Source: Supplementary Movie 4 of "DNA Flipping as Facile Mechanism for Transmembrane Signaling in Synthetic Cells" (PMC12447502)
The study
The authors make giant unilamellar lipid vesicles (GUVs, cell-free), add single-stranded DNA carrying a cholesterol anchor (Chol-ssDNA) to the outside, and test how this DNA interacts with the membrane and with DNA enclosed in the vesicles.

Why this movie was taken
It belongs to the tests of glycerol, with 0.5% glycerol added to the outer solution after Chol-ssDNA. The vesicles are probably DOPC, with 0.5 µM Chol-ssDNA (conditions of the related figure). Cyan is most likely the encapsulated Atto565-labelled ssDNA reporter, which is complementary to Chol-ssDNA and can bind it where they meet. An unlabelled scavenger strand outside neutralises leaked reporter. Single-channel confocal time-lapse in one panel, at the right of a text slide; the printed clock runs from 00m00s to 02m26s. Frame interval not stated. Scale bar 10 µm.

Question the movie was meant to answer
With glycerol outside, where is the reporter fluorescence in each vesicle, and does its distribution change over time, in which vesicles and how quickly?

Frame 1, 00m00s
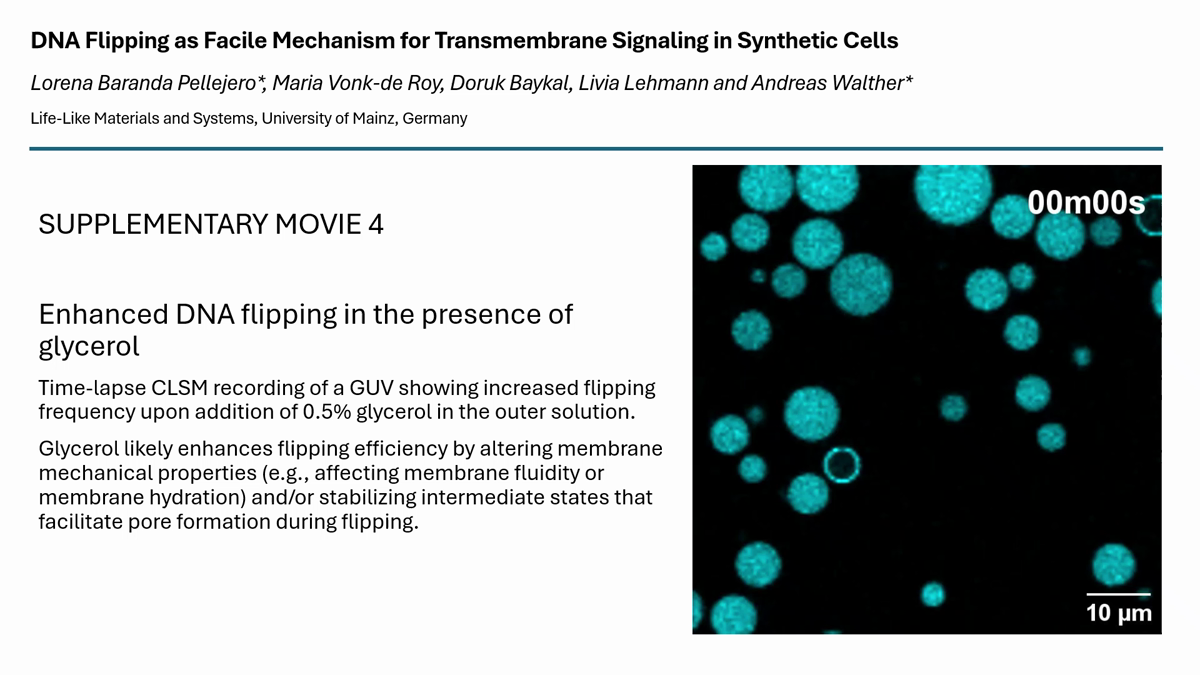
These giant vesicles are cell-free compartments: a single lipid bilayer, probably DOPC, encloses a solution of Atto565-labelled reporter ssDNA. Chol-ssDNA added outside inserts its cholesterol into the outer leaflet, leaving the charged DNA strand in the water. Cholesterol alone can swap leaflets readily, but dragging a polyanionic strand through the hydrophobic core is costly, so the bilayer should keep Chol-ssDNA and its complementary reporter apart. If the strand does reach the inner leaflet, it can capture reporter by base pairing and move fluorescence from lumen to membrane. The experiment probes whether this happens with 0.5% glycerol outside, which the authors propose eases the crossing by softening or hydrating the membrane or stabilising transient pores.

At the start, most vesicles still hold free reporter, filling their lumens evenly with no bright rim, while the outside solution is dark. Dimmer vesicles may have encapsulated less or be cut off-centre. One vesicle about 5–6 µm across has already switched, with a bright membrane around a nearly empty lumen, and another at the upper right edge looks similar. Inner-leaflet capture is the likely reading, since scavenger should neutralise leaked reporter, but confocal resolution cannot tell which leaflet carries it.

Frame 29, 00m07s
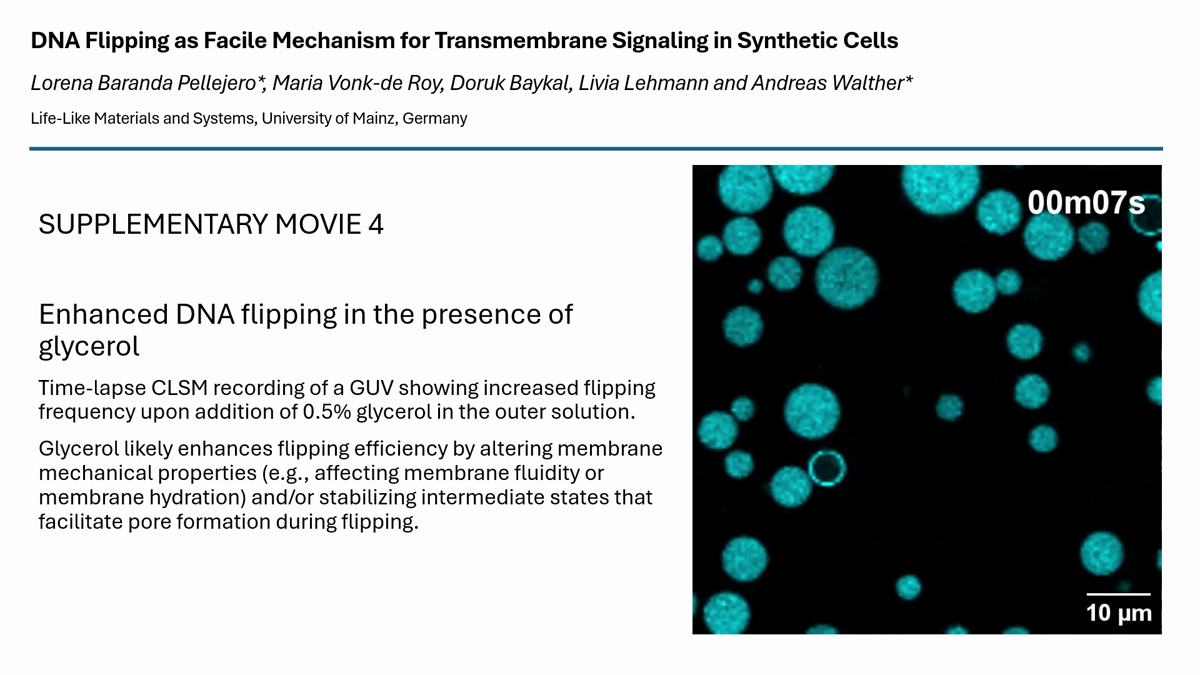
No vesicle visibly switches in these seven seconds, so each compartment keeps the state it started in. The filled vesicles still hold reporter evenly through their lumens, without a building rim, and the outside stays dark, giving no sign of bulk leakage. A short DNA strand should diffuse across a lumen this size in well under a second, so reporter is probably not slow to reach the membrane. More likely, too little Chol-ssDNA is exposed on the inner leaflet to capture it, making strand crossing the rare step.

The switched vesicle keeps its bright membrane and nearly empty lumen, as expected if base pairing holds the reporter there stably. Its close neighbour stays filled despite sharing the same outer solution, which suggests that crossing happens vesicle by vesicle. The vesicle at the upper right edge drifts further into view and proves to be rim-labelled too, supporting the earlier reading. Slight brightening of a few small vesicles probably reflects drift through the focal plane.

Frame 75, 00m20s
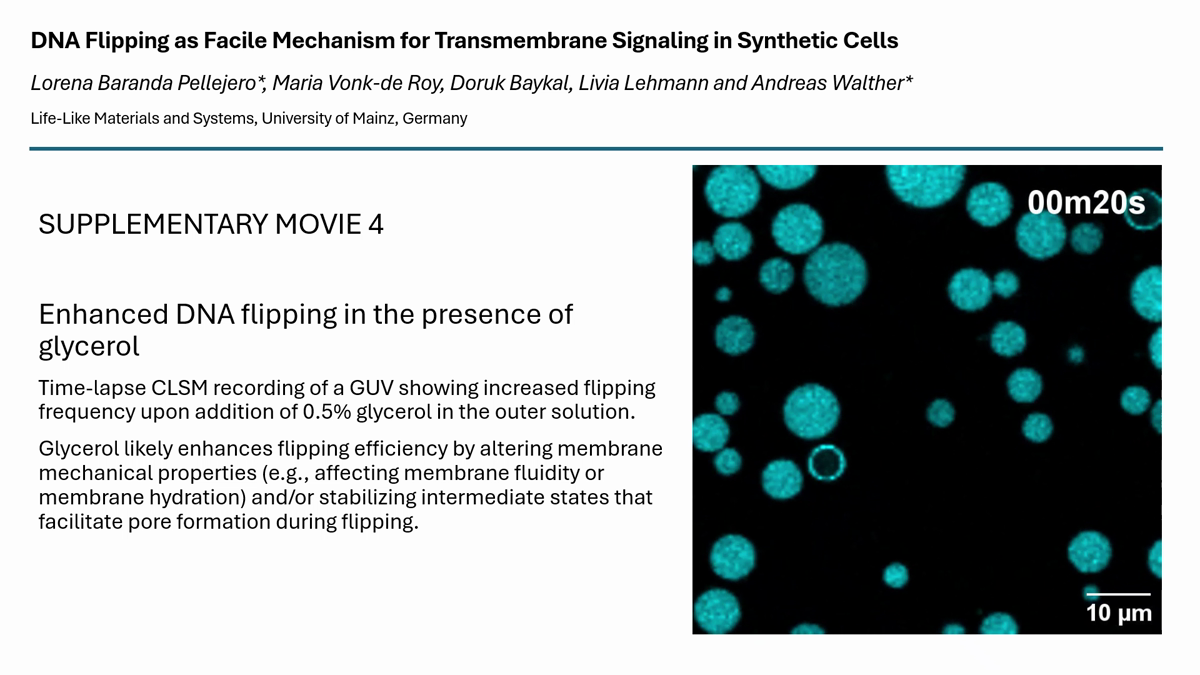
No further vesicle switches in these thirteen seconds, so the rare step has still not been caught. Nearly forty filled vesicles, counting those cut by the edges, keep reporter spread evenly through their lumens and none builds a rim, which suggests that the typical wait before Chol-ssDNA crosses is probably minutes or longer per vesicle, even with glycerol outside. A slow trickle of strands inward could still be under way, because a little membrane-bound reporter would be hard to see against a bright lumen.

The switched vesicle keeps its bright membrane, so the captured reporter shows no sign of being released. Its lumen is faintly brighter than the outside, which may be a little unbound reporter or out-of-focus membrane. It and its filled neighbour move slightly apart, each keeping its own state, so their closeness brought no visible fusion or sharing of contents. Most other changes are drift of free vesicles, including new ones entering at the edge.

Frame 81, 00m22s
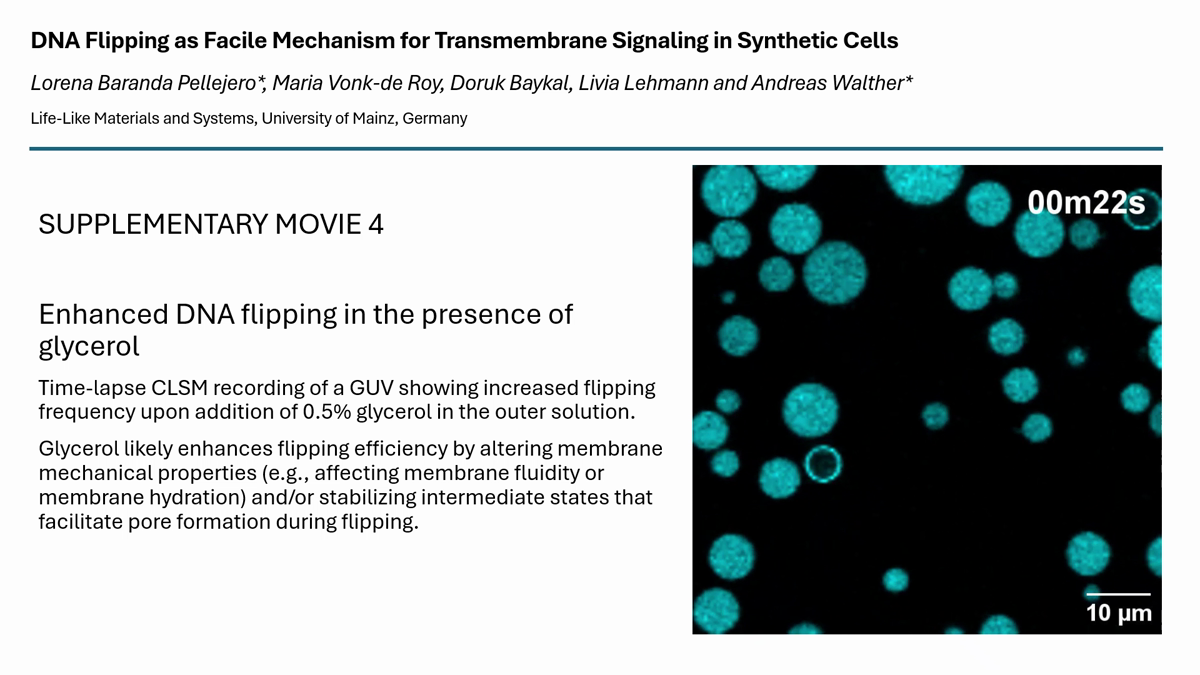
No vesicle switches in these two seconds, and this is too short a time to change the estimate of how rarely Chol-ssDNA crosses. The filled vesicles still hold reporter evenly to their edges, with no rim forming, so any strands that have reached their inner leaflets capture too little reporter to see. The outside stays dark, with no visible burst of escaping reporter, although scavenger could hide a slow leak.

Both rim-labelled vesicles keep their reporter at the membrane, consistent with stable base pairing there. The switched vesicle near the two filled ones still lies close to them without passing on its state, so whatever let DNA cross its bilayer remains confined to that membrane. One very small vesicle at the upper left shrinks and dims, but it is drifting and probably leaving the focal plane, as its reporter shows no move to a rim.

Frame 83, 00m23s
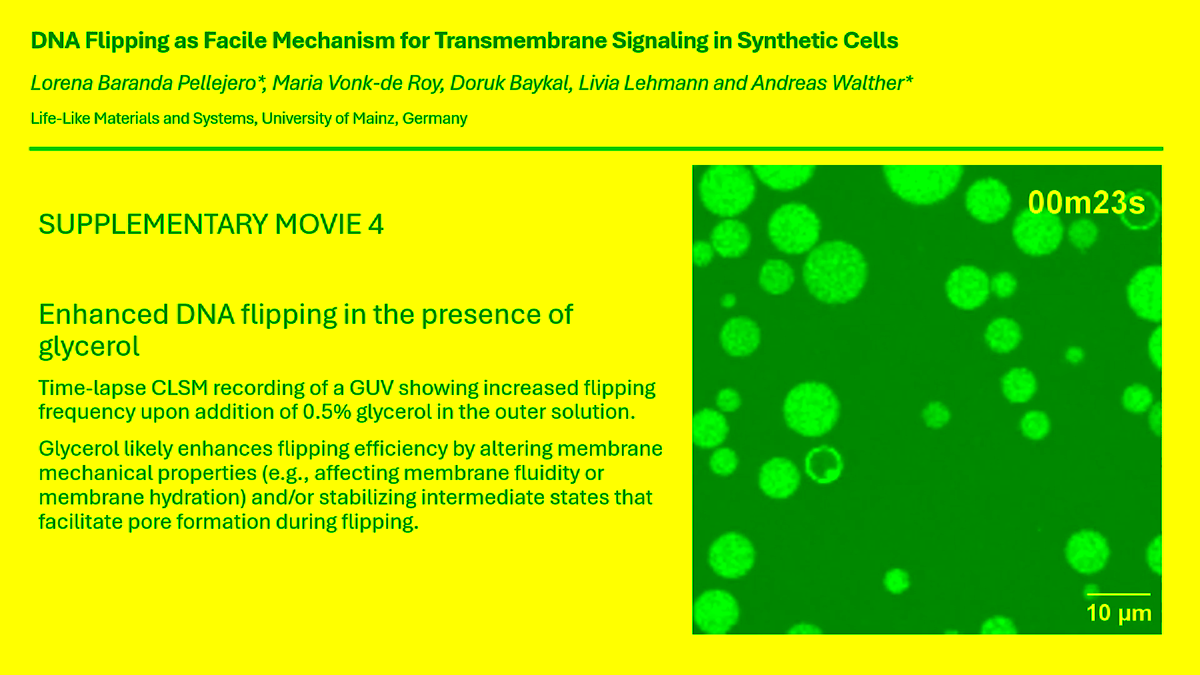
No filled vesicle switches in this second: each still holds reporter evenly to its edge, with no rim forming. The whole slide, text included, changes colour in this frame, so the apparently raised background is a recording fault rather than reporter leaking out, and brightness cannot be compared with earlier frames.

The one local change is in the switched vesicle beside the two filled ones. It keeps its thin labelled membrane, but a compact bright patch now sits against the inner side of that membrane, where the previous frame showed only a faint lumen. A small internal vesicle, or an inward fold or bud of membrane carrying captured reporter, probably moved into the focal plane. Released reporter is less likely, because free DNA would spread through so small a lumen almost at once instead of staying in a patch. With only one frame, and a faulty one, the patch could also be an artefact, so it is not yet evidence of membrane remodelling.

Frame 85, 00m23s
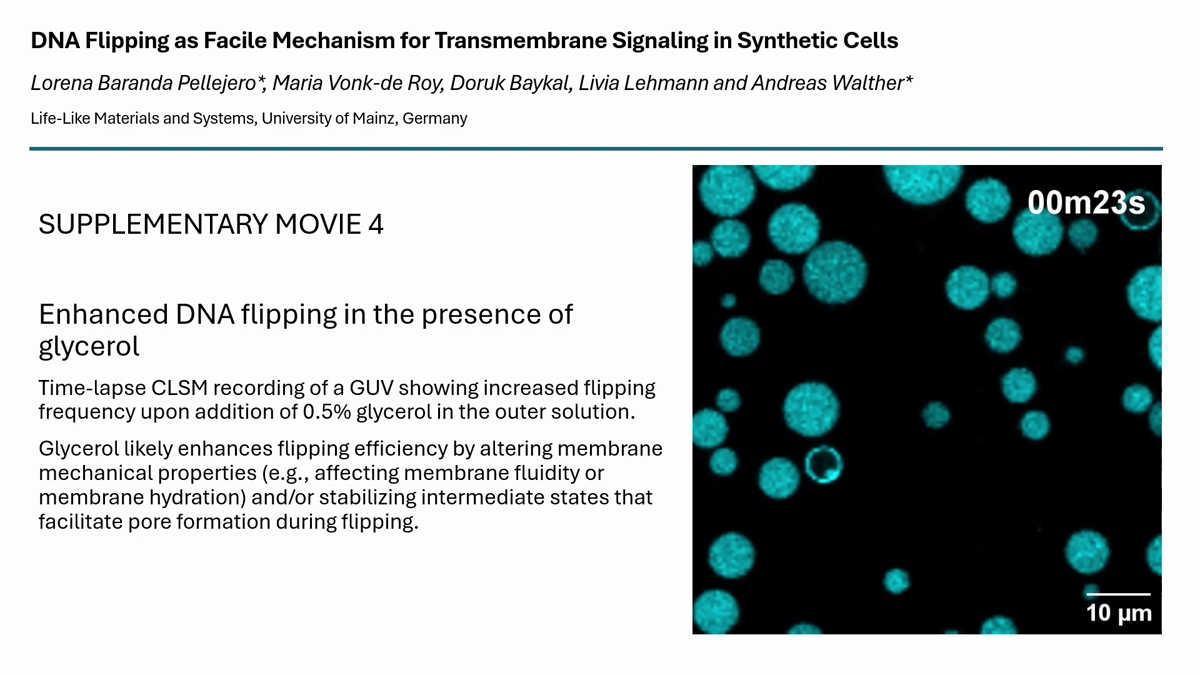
No vesicle changes state here. The clock has not advanced and the vesicles sit in the same places, so this is probably the same exposure shown again with its normal colours, and it says nothing new about how fast Chol-ssDNA crosses. The outside is dark again around the filled vesicles, confirming that their reporter had not leaked out.

The bright patch against the inner side of the switched vesicle's membrane is still there, so the colour fault did not create it. Reporter really is concentrated at that spot, while the rest of the lumen stays nearly empty. That fits captured reporter on a small internal vesicle or an inward membrane fold, where extra bilayer packs more labelled DNA into one place; a cluster of DNA or lipid on the membrane is also possible. Because this is probably not an independent exposure, whether the patch lasts or moves remains open.

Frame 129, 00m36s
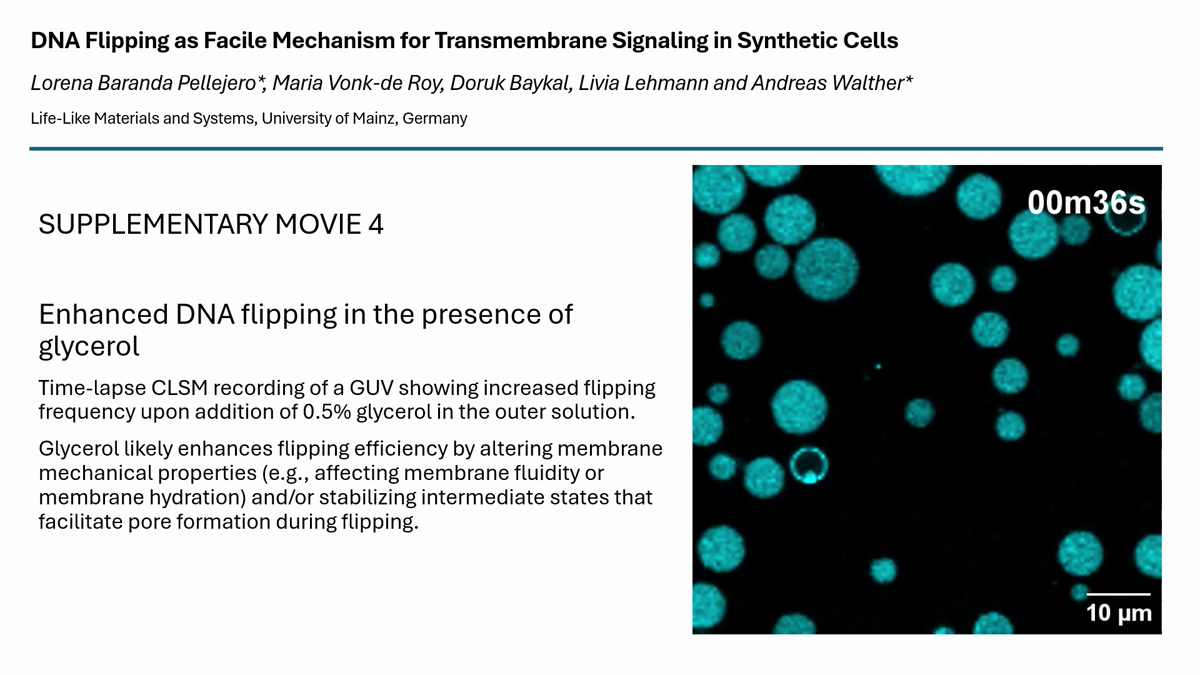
A vesicle just beyond the bottom edge probably bursts in this interval. A faint cloud of reporter appears at that edge at 28–29 s, spreads more than 10 µm into the field and fades over about five seconds, as expected of free DNA released all at once and diluted by diffusion. Ragged specks enter at the same place from 30 s, probably membrane fragments carrying reporter bound to Chol-ssDNA. The filled vesicles bathed in the cloud gain no bright rim as it passes, so released reporter does not visibly label outer leaflets, which fits the scavenger doing its job. None of them completes a switch.

The switched vesicle answers the open question about its bright patch, which is real and mobile. The patch moves within a few seconds to another stretch of the inner membrane, fades from view by 29 s, reappears there at 31 s and is bright again now. A small internal vesicle or inward bud carrying captured reporter, wandering along the fluid bilayer and through the focal plane, fits best. Such coming and going argues against a stationary fold and against steady growth of a new structure. Meanwhile, the membrane stays labelled all round and the lumen nearly empty, so the motion releases no visible reporter.

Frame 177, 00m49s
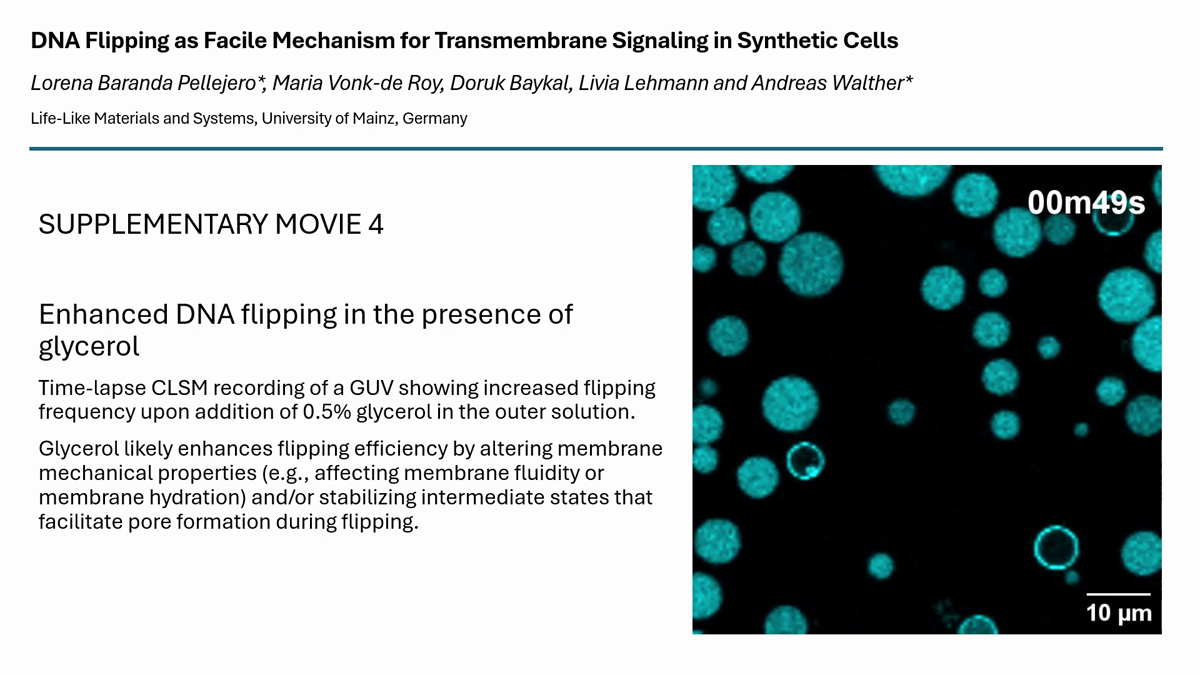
The rare step is finally caught, in two vesicles. The first is cut by the bottom edge, beside the fragments of the presumed burst: its lumen begins to dim at about 36 s, a bright rim surrounds it by 38 s, and by 47 s the lumen still holds roughly 60% of its starting brightness, so its switch is incomplete. It starts about seven seconds after the reporter cloud. In another movie of this study a vesicle beside a bursting one also gains a labelled membrane, so the disturbance may have helped open this bilayer, but one case could be chance.

The second, about 7 µm across and toward the lower right, is abrupt. It stays evenly filled until 45 s, has a rim around a half-dimmed lumen at 46 s, and is nearly empty by 48 s. Its size and place barely change, so this is the same vesicle and it has not burst. With no rim building beforehand, a slow trickle of strands is unlikely here. Chol-ssDNA probably crosses in bulk, perhaps through a transient pore that then reseals; lipid-like lateral diffusion could spread it around this membrane within seconds. Reporter escaping to bind outer-leaflet strands is not excluded, though scavenger should limit it. Other filled vesicles, including the nearest neighbour, are unchanged, supporting vesicle-by-vesicle crossing. In the first switched vesicle, the mobile patch persists.

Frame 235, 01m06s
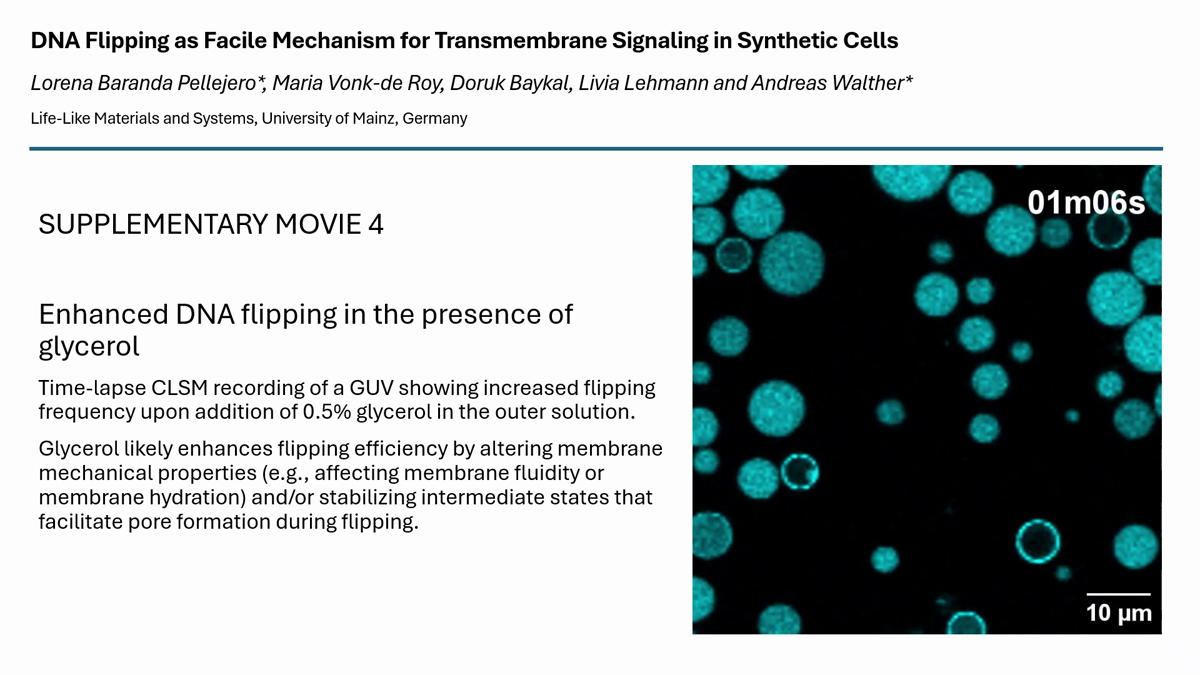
Another full sequence is caught, and this one is gradual: the small dim vesicle beside the large one at the upper left moves its reporter from lumen to membrane over more than ten seconds. It is evenly filled at 49 s, though starting to dim, has a faint rim by 52 s, and its lumen then darkens steadily to about 45% of its starting brightness by 1m06s, inside a thin continuous rim. Focal drift would not create a rim at nearly constant size. Chol-ssDNA is probably entering through a smaller or shorter-lived opening here, so capture is limited by strand supply; leakage of some reporter is also possible. The weak rim fits its small initial load. My earlier argument against a slow trickle therefore holds only for the abrupt switcher.

The vesicle at the bottom edge empties further, so its switch is continuing slowly. A filled vesicle at the lower left edge starts a slow one too: from about 50 s its lumen falls to roughly two-thirds of its starting brightness while a slight rim appears at nearly constant size. Most others stay filled, and earlier switchers remain labelled.

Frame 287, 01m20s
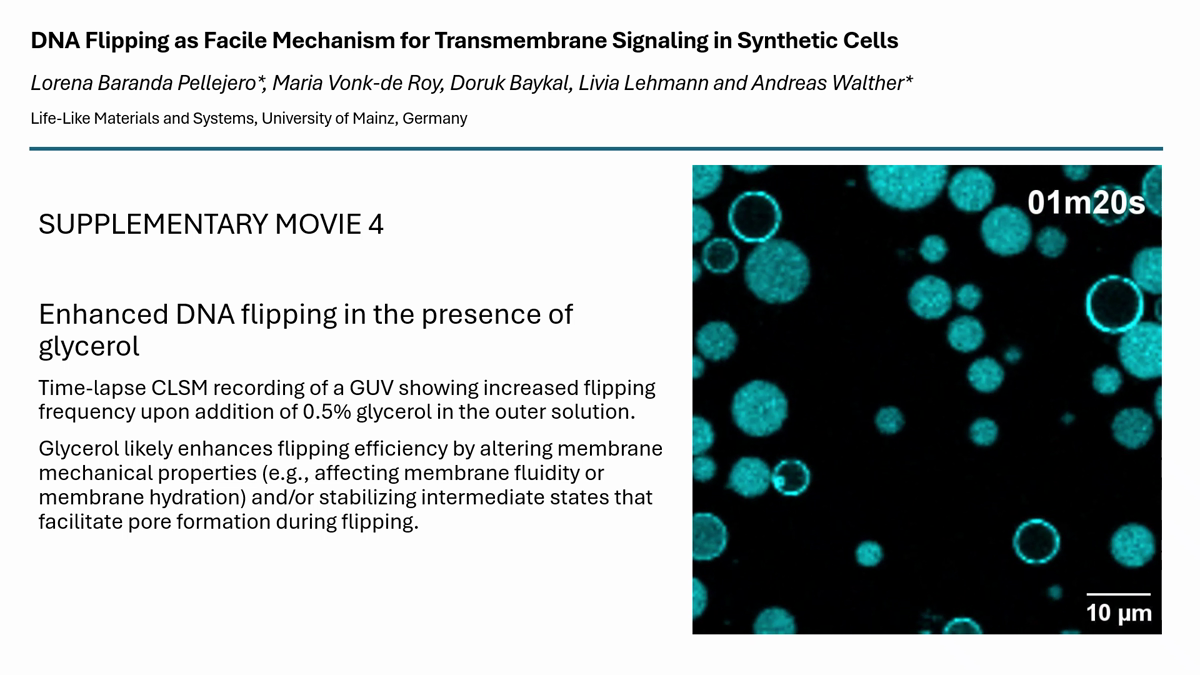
Two more large vesicles move their reporter from lumen to membrane, both quickly, and the larger shows that labelling starts at one place. In the vesicle at the right, about 9 µm across, a short bright arc appears on one side of a still full lumen at 1m13s. At 1m14s it covers about half the membrane, the opposite side is still unlabelled and the lumen has lost some 40% of its signal. The rim is complete by 1m15s and the lumen nearly empty by 1m17s. Chol-ssDNA probably enters through one local opening and spreads around the inner leaflet, capturing reporter as it goes; crossing half the circumference, about 14 µm, in roughly two seconds is not too fast for lateral diffusion. Another movie of this study, of a larger vesicle, shows a similar one-sided start.

The roughly 8 µm vesicle at the upper left is full at 1m15s and rimmed around a nearly empty lumen by 1m18s. Neither visibly shrinks or bursts, so the opening probably reseals. Their strong rims fit a larger lumen supplying more reporter per membrane area.

The vesicle at the lower left edge stays partly filled inside a clearer rim. Filled neighbours touching both new switchers are unchanged. Switching is more frequent than in the first half-minute, perhaps because strands or glycerol effects accumulate, though the numbers are small. The first switcher's patch keeps roaming its inner membrane.

